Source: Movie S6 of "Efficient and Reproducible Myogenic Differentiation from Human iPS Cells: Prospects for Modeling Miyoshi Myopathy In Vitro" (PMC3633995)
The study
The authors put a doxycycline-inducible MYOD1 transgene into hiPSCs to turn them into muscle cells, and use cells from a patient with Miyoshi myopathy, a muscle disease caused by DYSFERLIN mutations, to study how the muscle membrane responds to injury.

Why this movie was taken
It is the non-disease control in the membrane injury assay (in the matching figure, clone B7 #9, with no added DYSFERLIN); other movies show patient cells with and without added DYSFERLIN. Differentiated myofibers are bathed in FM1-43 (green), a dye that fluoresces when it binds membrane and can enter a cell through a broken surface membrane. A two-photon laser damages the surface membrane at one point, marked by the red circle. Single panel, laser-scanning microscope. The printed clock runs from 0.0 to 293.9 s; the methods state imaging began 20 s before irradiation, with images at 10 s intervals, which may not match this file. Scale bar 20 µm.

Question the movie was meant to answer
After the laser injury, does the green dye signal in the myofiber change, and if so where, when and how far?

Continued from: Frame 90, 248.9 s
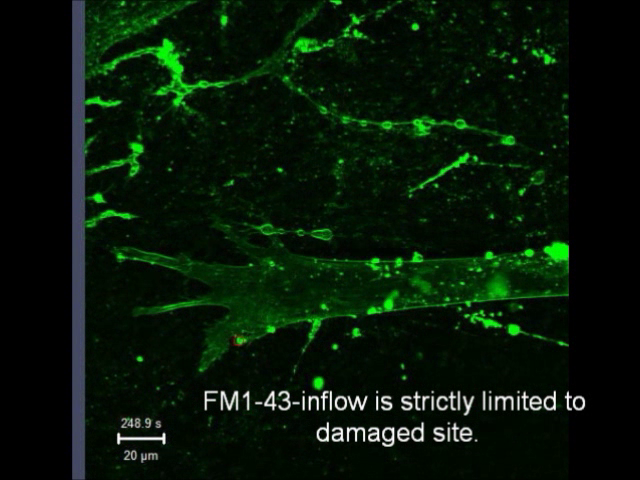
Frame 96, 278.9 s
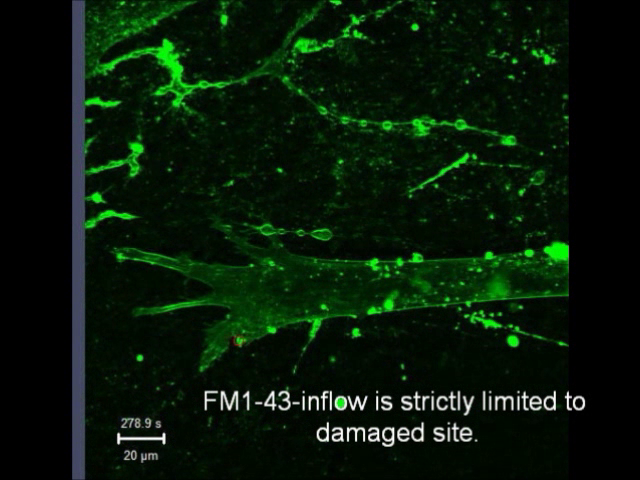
The myofiber keeps the strong label confined through another 30 s, but its splayed end is now visibly brighter. At 278.9 s, about 255 s after the early patch faded, the FM1-43 spot at the lesion is compact and no dimmer, and the second patch stays in place. The foot beyond the wound is brighter and grainier than at 248.9 s, and the nearby cytoplasm has also risen. The uninjured processes and neighbouring cells brighten in the same interval, so a focus shift, dye loading or membrane uptake is probably the main cause. A very slow leak could add to it. The glow deep in the fiber body does not share the rise, so there is no sign of dye sweeping along the fiber. Lasting closure to fast inflow remains the best reading, with dysferlin-dependent repair the probable but unlabelled cause.

The body that left the wounded margin has travelled about 14 µm farther away, and a larger sphere has moved about 5 µm off a beaded strand beside the fiber. Both behave as free debris in a moving bath.

The two beads on the opposite margin have not kept converging, so that 1 µm shift may have been only jitter. The sarcolemma there stays continuous.

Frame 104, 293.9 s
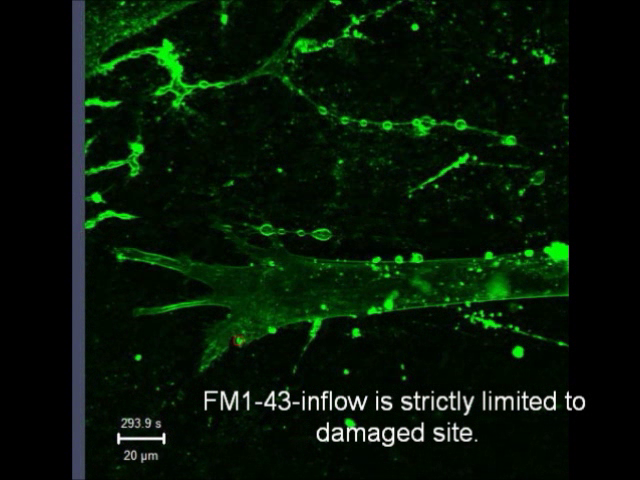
The myofiber ends the recording with its barrier to fast inflow still holding: at 293.9 s, about 270 s after the early patch faded, the FM1-43 spot at the lesion is no larger and the second patch stays in place. The nearby cytoplasm and foot are slightly fainter than at 278.9 s but clearly brighter than around 83.9 s, a rise shared with other processes and neighbours. The foot's tip has also drawn back about 2–3 µm since the injury, while two other processes kept their length, so the wounded lobe has retracted a little.

Dye entered within 8.9 s, reached roughly 15–18 µm around the wound, and retreated to a compact spot by 23.9 s. A second patch grew beside it until 128.9 s and then contracted. The caption's "strictly limited to damaged site" fits the lasting outcome, although both patches exceeded the marked circle. Rapid resealing explains the first retreat best, but dysferlin's part can only be judged against the patient fibers.

The body that left the wounded margin and a smaller sphere each drift another 8–10 µm in a similar direction, as loose debris would. The two beads on the opposite margin shift by about 1 µm again without any haze inside, fitting jitter or a slight focus change.

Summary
The myofiber's sarcolemma excludes calcium and FM1-43, so a hole lets dye label internal membranes until the gap closes. In other muscle work calcium entry triggers dysferlin-dependent resealing, which takes about 80 s in laser-wounded human myotubes (PMC7409186); neither calcium nor dysferlin was labelled here. Before injury (0.0 s) the margin was intact. By 8.9 s dye had labelled a patch about 18 × 9 µm inside the fiber. By 23.9 s the patch had shrunk to a 5–6 µm spot while a faint haze spread 10–18 µm, and then the haze also faded, which fits rapid resealing and dilution. A second patch on the same margin, about 13 µm away, grew from a faint point at 83.9 s to about 37 µm² at 128.9 s, with a haze reaching roughly 10 µm, and contracted by 173.9 s. Loose labelled spheres drifted past, and at least one crossed over the fiber, leaving no dye in the cytoplasm.

From about 128.9 s the wounded foot and cytoplasm slowly brightened. The fiber's other processes and uninjured neighbours did too, so focus drift, dye loading or membrane uptake probably contributes. A very slow leak is not excluded.

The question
Yes, the signal changes, mainly at the wound. Frames at 0.0 and 8.9 s show its appearance, 23.9 to 68.9 s its retreat to a spot, 98.9 to 173.9 s the rise and fall of the second patch, and 218.9 and 293.9 s the lack of a dye front into the fiber body. Lasting strong label stays local, but "strictly limited" is only partly supported. The exact injury and closing times fall between frames, and resealing is inferred.

The companion movies give a contrast. In the patient fiber (S4), strong label reached about 40 µm at 8.8 s and over 100 µm by 38.8 s, as the wounded end withdrew. In the patient fiber with added DYSFERLIN (S5) it stayed within about 50 µm. These are single fibers with different shapes, so they support a dysferlin role without proving it.

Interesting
1. Thin processes of uninjured neighbours became beaded, building from about 100–130 s into hollow rings by 293.9 s, some more than 100 µm from the wound. A hollow dome, probably a bleb, grew on the fiber's own opposite margin. The change is clear; dark centres argue against dye filling these swellings. Osmotic, cytoskeletal or dye/light stress could cause it. Image unwounded dishes with and without dye, vary light dose and osmolarity, and add a calcium reporter.

2. The second patch rose and fell like a slower copy of the first, close to where dye lingered at 23.9 s. A small secondary leak that closed is my leading guess, with low to moderate confidence; membrane uptake or a fold moving through focus could look similar, and stuck debris fits poorly. Z-stacks with membrane and annexin reporters and a soluble second-colour dye could separate these.

3. The first patch faded within 15 s as haze widened, which supports dilution over bleaching alone, and the wounded foot's tip later drew back 2–3 µm while two other processes kept their length. I am fairly sure of both measurements but not of the cause. Faster z-stacks, a volume marker, a low-calcium control and a contractility inhibitor would test them.

